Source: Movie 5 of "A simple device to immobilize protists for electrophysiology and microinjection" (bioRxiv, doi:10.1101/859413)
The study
The authors build a small Plexiglas device in which liquid is drawn down through a transparent polycarbonate filter (pore diameter 12 µm) to hold swimming Paramecium tetraurelia against the filter. They test it for intracellular recording and microinjection.

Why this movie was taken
It tests the effect of a running peristaltic pump on a cell during intracellular recording. No genetic modification or fluorescent marker is described; the image is transmitted light, seen from above. In this setup, electrophysiology uses a 40x water immersion objective with DIC and two sharp glass microelectrodes filled with 1 M KCl, which enter the cell. The pump is switched on at t = 20 s, then switched on and off every 10 s. An inset at upper right, absent from the first frame but present in the last, shows a blue trace, taken to be the membrane potential; its axis runs from about -40 to 10 (presumably mV; no unit is printed). No clock or scale bar is visible in the two frames checked, and the playback speed is not stated.

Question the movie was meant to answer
Does switching the pump on or off affect the impaled cell or its membrane potential, and if so, how?

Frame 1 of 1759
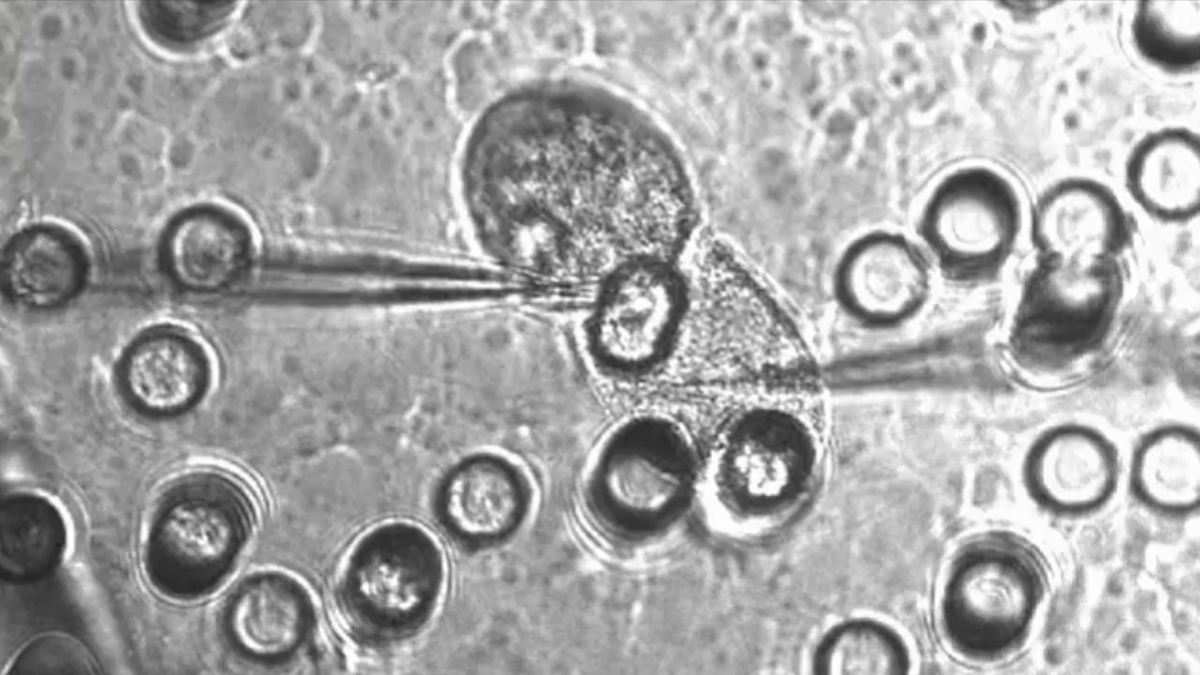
The system is a single swimming cell, *Paramecium tetraurelia*, whose membrane potential controls its cilia. In earlier work, the resting membrane sits tens of millivolts negative, largely through K⁺ conductance. Depolarization opens voltage-gated Ca²⁺ channels in the ciliary membrane, and the Ca²⁺ that enters reverses the ciliary beat, so the cell backs up. Touch feeds into this circuit: anterior contact opens Ca²⁺-permeable channels and depolarizes the cell, while posterior contact opens K⁺ channels and hyperpolarizes it. Fluid drawn through the filter could therefore act as a mechanical stimulus, or it could shift the cell on its electrodes and make the membrane leak. The pump test asks whether either happens.

The cell now lies across the filter with several 12 µm pores visible through or beside it, where downward flow would press it against the membrane. Its body is narrowed into two granular lobes, probably one cell deformed by suction or by the electrodes, though a single frame cannot exclude a second cell. One microelectrode reaches the waist and the other runs into the lower lobe, consistent with double impalement. With two electrodes, one can pass current while the other reads voltage. The pump should still be off, and no voltage trace is shown yet, so resting potential and ciliary beating cannot be judged.

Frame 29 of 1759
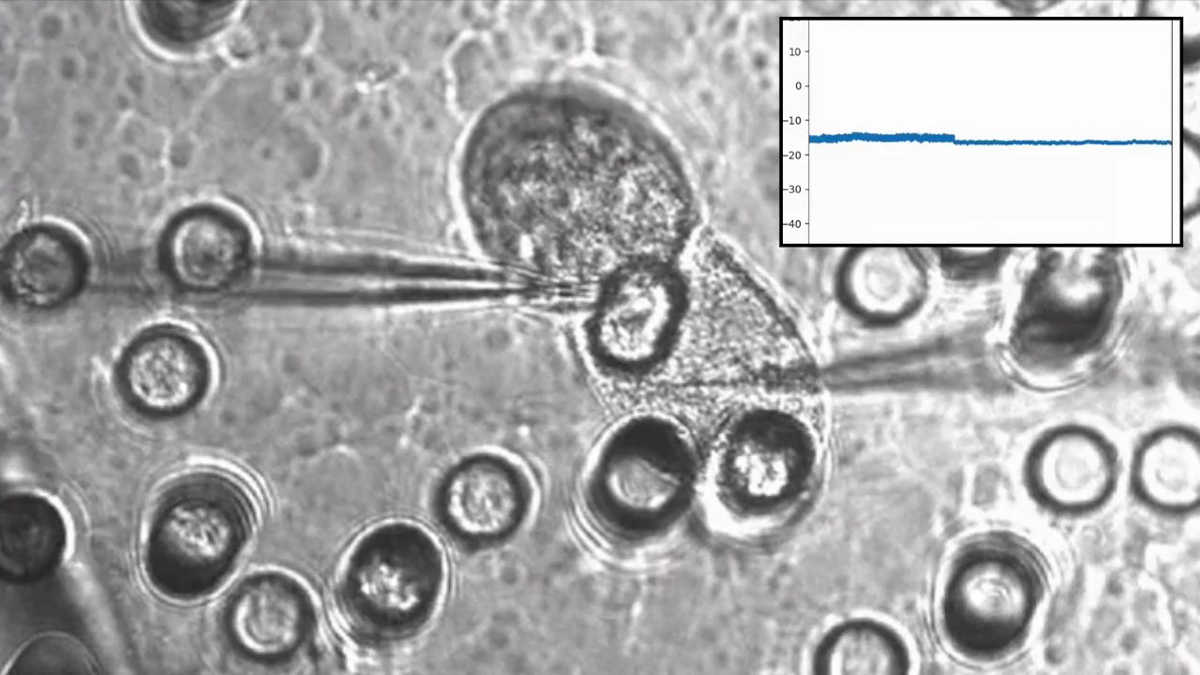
The cell is holding a steady negative membrane potential, with no Ca²⁺ action potential or slow depolarization in the trace that has now appeared. It reads about −16 mV, less negative than the −20 to −30 mV usually quoted for *Paramecium* [PMC8208649] but inside the spread found in *P. tetraurelia* held this way, about −25 ± 11 mV [PMC9946239]. Leak around the two electrodes, the bath ions, or an electrode offset could each contribute.

The trace moves leftward as time passes, so its older part shows a thicker, noisier level near −15 mV that drops abruptly to a quieter level about 1 mV more negative. That step predates the movie's start. In this study's impalement recording the trace changes thickness just as abruptly when recording switches to the second electrode, so a change of reading electrode is probable here; an earlier pump switch or a small change in leak is less likely.

At the very end of the interval a bright body beside the left electrode's entry shrinks to a remnant within about 0.3 s, while the cell outline and both electrodes stay put. Such an abrupt loss in place suggests a contractile vacuole expelling osmotic water, though one loss cannot prove it. The pump should still be off, so this is the cell's own activity.

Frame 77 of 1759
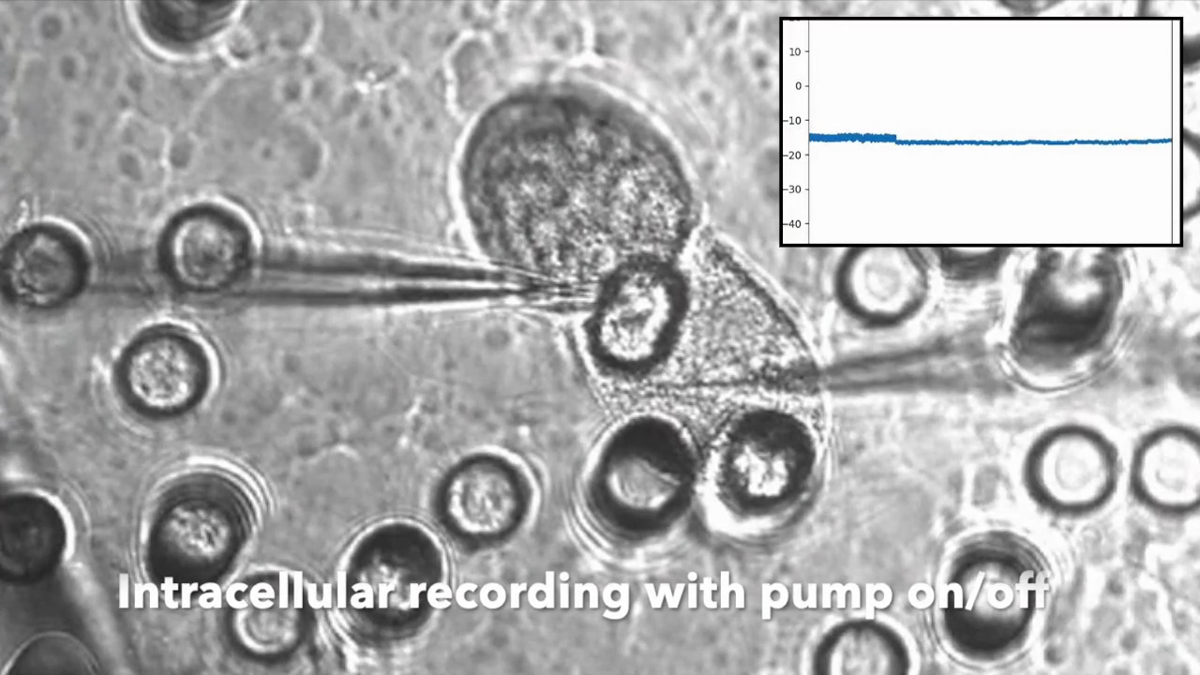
The cell is still resting quietly, and its membrane potential stays near −16 mV with no Ca²⁺ action potential. The newest stretch of trace creeps up by roughly 1 mV or less, without the thicker noise of the older segment. This could be ordinary fluctuation in resting K⁺ and Ca²⁺ conductances, a slight change in leak around an electrode, or electrode drift. A pump effect is unlikely, since the pump should still be off. The older noisy-to-quiet step only moves left unchanged, confirming that it is a past event.

Inside the upper lobe, granules and vacuole-like patches keep changing places while the cell outline and both electrodes hold still. This supports cytoplasmic streaming, known in healthy *Paramecium* as cyclosis, and suggests that the impaled cell is still active. Its immobility is useful here: with the electrodes steady, later voltage changes would be harder to blame on gross slippage, although ciliary beating remains unresolved.

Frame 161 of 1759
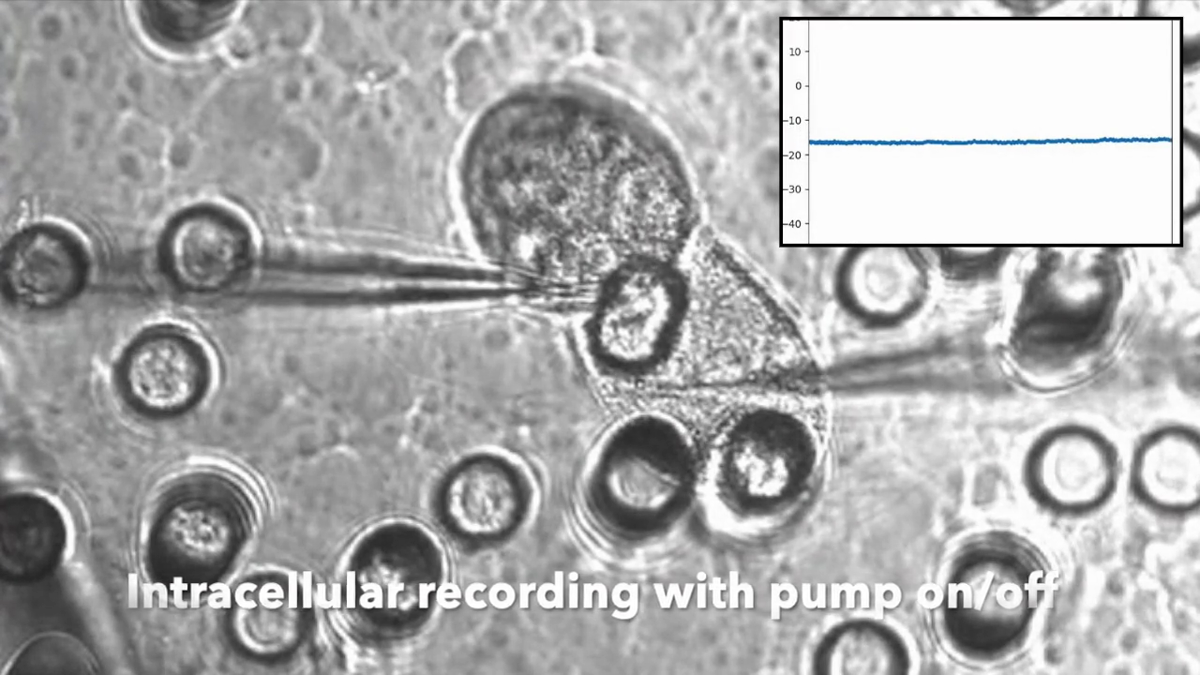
The cell remains at rest in its baseline state. The noisy older segment has now left the trace, and the remaining record is a quiet line with no Ca²⁺ action potential. The membrane potential rises only from about −16.5 to −15.5 mV across the window. Because this rise is slow and sustained, a gradual change in electrode seal leak, resting conductance or electrode offset now seems likelier than brief channel fluctuation. It is much too slow and small for a Ca²⁺ spike, and the pump should still be off, so the later on/off steps must be judged against this drift.

The probable contractile vacuole starts to refill. A bright body regrows beside the left electrode's entry, at the site where one was lost at the start, about 3.5 s after that loss, and keeps enlarging. Loss and regrowth at one fixed place fit expulsion and collection of osmotic water better than a crystal or vacuole carried into focus by streaming. Granules elsewhere in the upper lobe keep rearranging, while the lower lobe's finer granules shift less obviously, perhaps because that part is flattened or the waist restricts exchange. The cell outline and both electrodes hold position, so gross movement is not the source of the drift.

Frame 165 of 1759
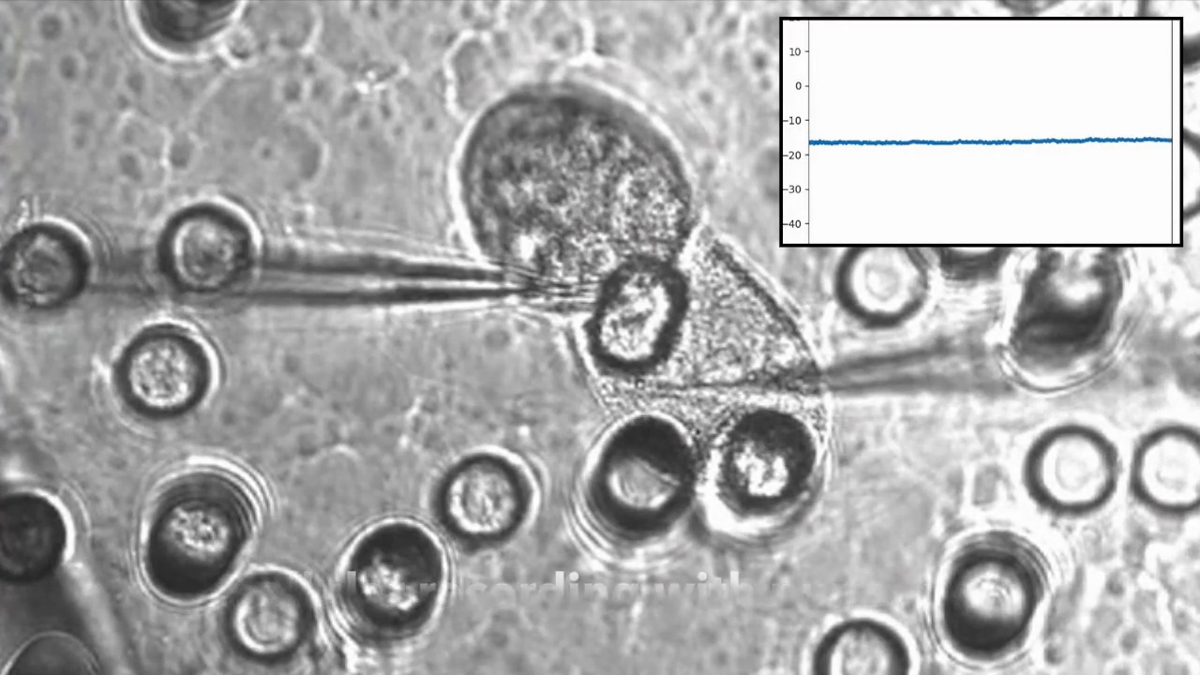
The cell stays in its resting baseline state, with no visible response over these four frames. The membrane potential holds near −16 mV at the newest end of the trace, with no Ca²⁺ action potential, hyperpolarization or return of the thicker noise seen earlier. The slow rise has added nothing measurable, which is expected if it reflects gradual change in seal leak, resting conductance or electrode offset, though the interval is too short to say that it has stopped.

The cell outline, waist and both electrode entries stay in place. Granules in the upper lobe shift only slightly, and the bright body near the left electrode remains there, so cytoplasmic streaming is neither clearly faster nor arrested. Nothing here suggests that the pump has started; the cell still provides a quiet, slowly drifting reference for its first switch-on.

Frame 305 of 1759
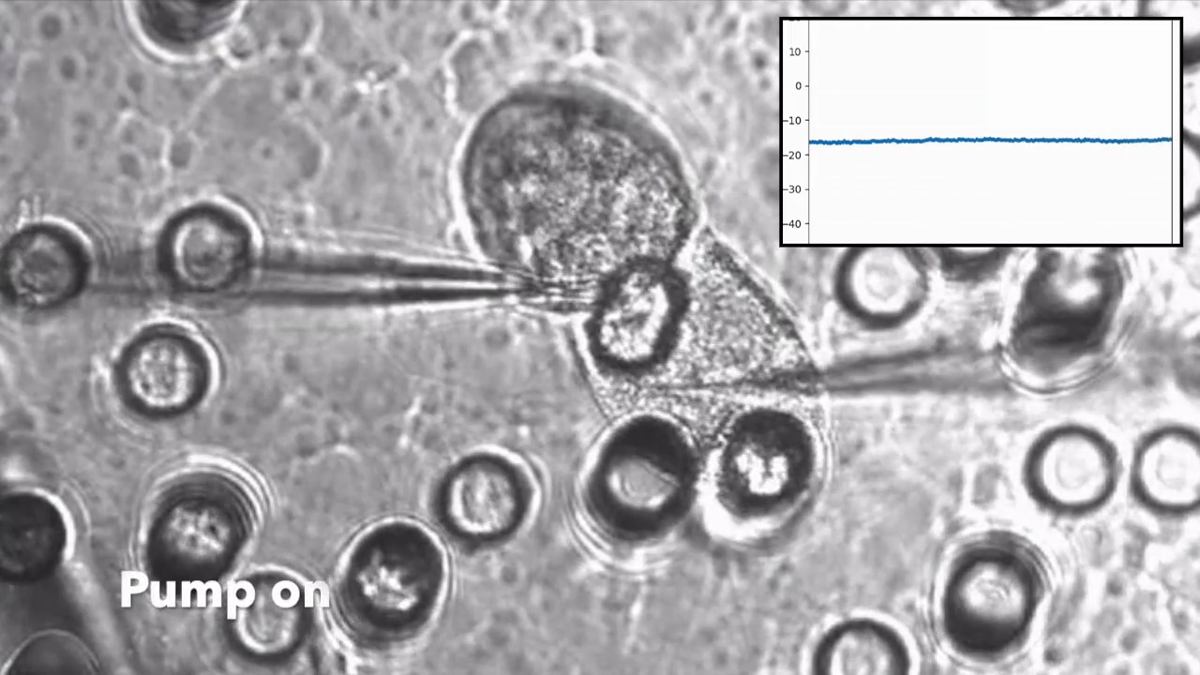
The cell shows no electrical response as the "Pump on" label appears. Its membrane potential remains near −16 mV, with no Ca²⁺ action potential or hyperpolarizing receptor potential. For about half a second after the label the cell also stays still; only in the last quarter-second does the lower lobe's edge begin to draw in, so label and flow are not exactly synchronized. The trace has had almost no time to register that load, and a delayed response is still possible.

The slow rise has levelled off, with only a shallow dip of less than 1 mV, which argues against a progressively failing seal and gives a flatter baseline.

The probable contractile vacuole fills steadily through most of the interval and then collapses within about 0.3 s at its very end, roughly 11 s after its previous loss. Refilling and a second abrupt loss at the same site strengthen that identity. The collapse falls within about a tenth of a second of the first movement, so suction could have triggered it, but a vacuole that had been filling for several seconds was probably near emptying anyway. The left electrode's entry and the waist hold nearly still, and granules in the upper lobe keep rearranging.

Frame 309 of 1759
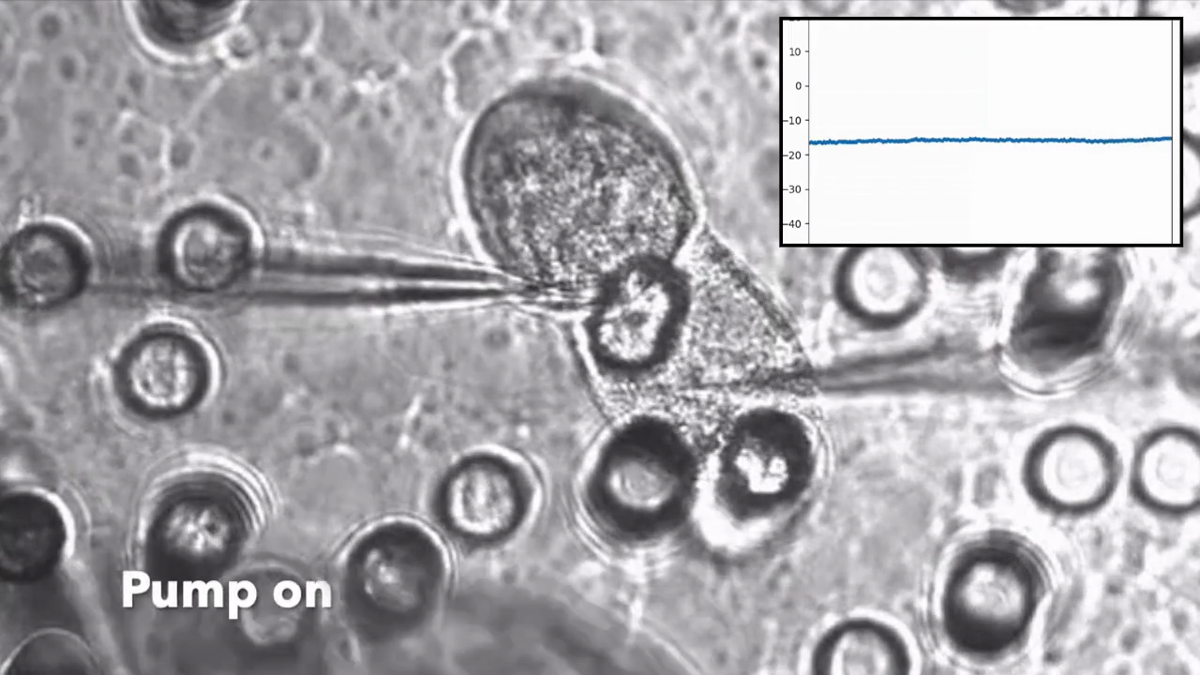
The impaled cell now shows a small mechanical change, probably the first effect of the pump, but no electrical response. Its upper lobe bulges slightly outward and its granules look finer and sharper, while the lower lobe's edge draws in a little at the right electrode, whose tip becomes harder to see. Because the pores stay in place, the cell itself has shifted or flattened slightly, as expected if downward flow presses it against the filter; spontaneous movement is also possible.

The membrane potential stays near −15.5 mV, with an upturn of well under 1 mV that began before this change. Any mechanosensitive current is therefore too small to approach a Ca²⁺ action potential, and neither electrode seal has failed.

A large, blurred dark body has also arrived nearby, shading several pores. Its size and sudden entry suggest another *Paramecium*, swimming or carried by flow out of the focal plane, though its identity cannot be confirmed. It has not visibly touched the impaled cell.

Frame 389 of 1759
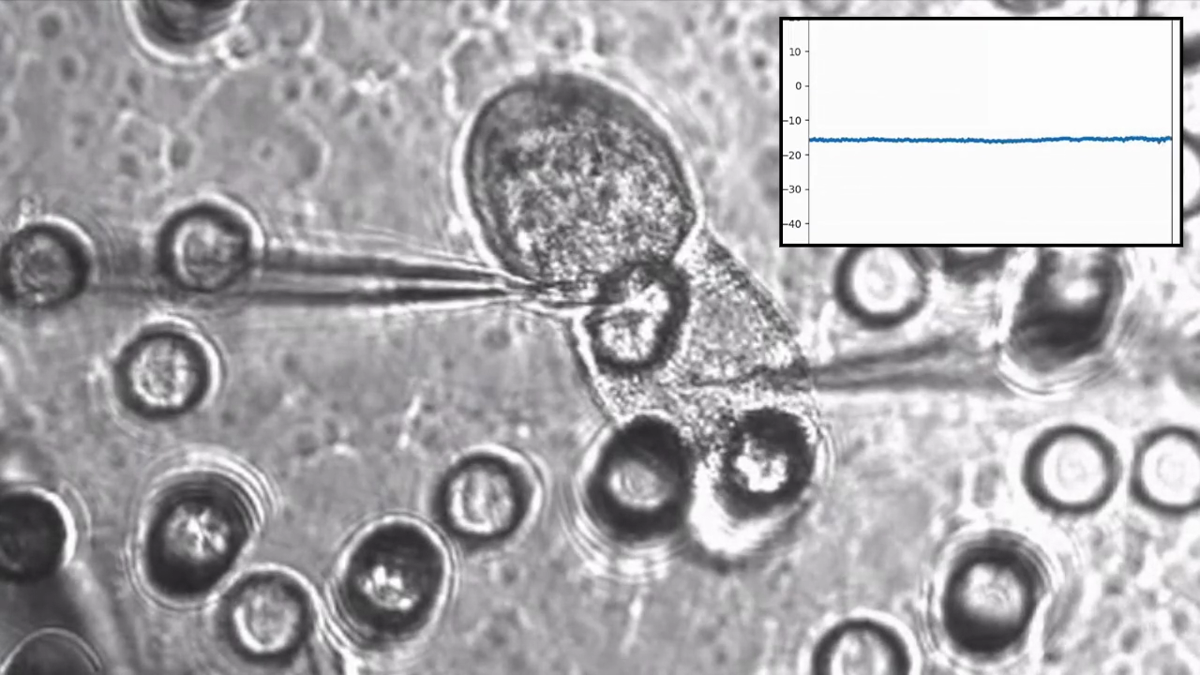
The cell is loaded rhythmically through the first stretch of pumping and still gives no clear electrical response. After its first displacement it does not sit still: the upper lobe pushes out and eases back, and the lower lobe draws in and relaxes in step with it, once about every 1.5 s and by a few tenths of a micrometre. About two such cycles have passed. This beat was absent before switch-on, so it probably comes from the pulsating flow of the peristaltic pump rather than from the cell.

The membrane potential stays near −15.5 mV, with no Ca²⁺ action potential, mechanoreceptor hyperpolarization or progressive depolarization, so neither a large mechanosensitive current nor worsening electrode leak is evident. The newest part of the trace looks slightly more ragged, by well under 1 mV; pump vibration, pickup or channel fluctuation could each do that.

The waist barely moves, so the rhythm bends and stretches the cell between its held points more than it shifts it bodily. The probable contractile vacuole is starting to show again at its old site. The blurred body was gone within about 0.2 s without visibly touching the impaled cell, which fits a free *Paramecium* swimming past, though passive drift cannot be excluded.

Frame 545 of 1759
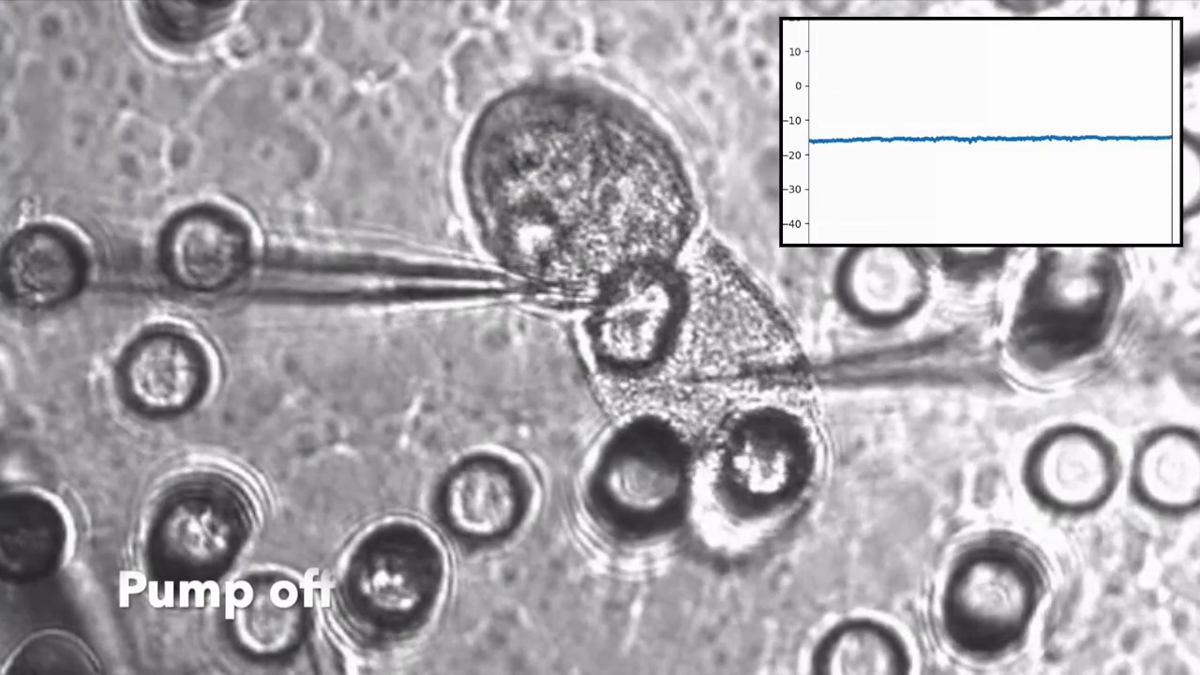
The impaled cell rides through about four more pump pulses without a clear electrical response, then relaxes as the pump stops. Until then, both lobes keep moving out and back about every 1.5 s. Roughly 0.4 s after the "Pump off" label, the upper lobe begins to draw in at its far end, the lower lobe begins to spread, and the granules look coarser. This reverses the displacement seen at pump-on, so flow pressing the cell against the filter is now much likelier than spontaneous movement as its cause.

The membrane potential drifts by only about half a millivolt, to near −15 mV, with brief dips below 1 mV and no Ca²⁺ action potential. The dips do not recur with each pulse. Repeated deformation therefore neither drives a large mechanosensitive current nor breaks either seal. The trace has had little time to register switch-off.

The bright body near the left electrode reappeared early in the interval and has grown at its fixed site. That is what a contractile vacuole collecting osmotic water should do, and pump pulsation does not stop it.

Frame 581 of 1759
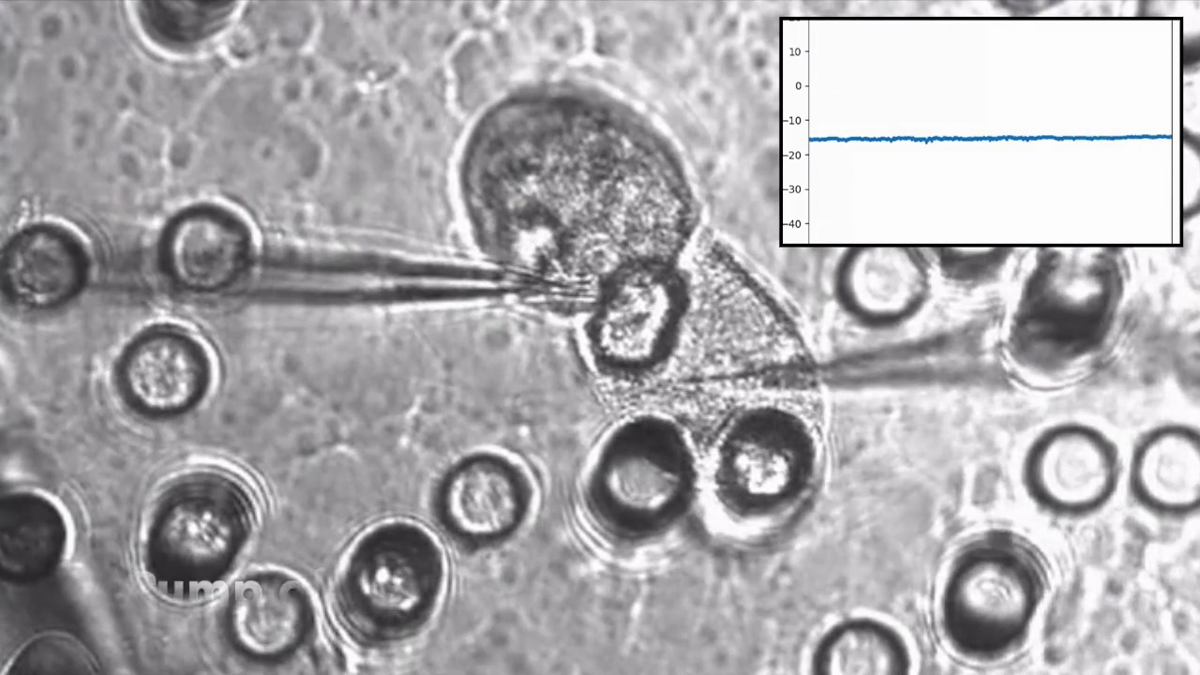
The cell adds no clear electrical response to switch-off. If the labels are 10 s apart, about 1.5 s of recording has followed this one, and the membrane potential stays near −15 mV. It rises by only about 0.3 mV, hard to tell from its earlier drift, with no Ca²⁺ action potential or hyperpolarization. Removing the flow therefore opens too few mechanosensitive channels to move the voltage appreciably, and both electrode seals hold.

The rhythmic movement has stopped, as expected if the pump drove it. The lower lobe spreads outward at the right electrode, and the bright margin around the nearest pore thins, while the upper lobe settles back. Most of this return takes about half a second and the remainder is slower, so the cell is probably settling viscoelastically as suction falls, though a slow decline of the suction itself would look similar.

Granules in the upper lobe shift only modestly. The probable contractile vacuole stays filled, as it did for several seconds before each earlier emptying.

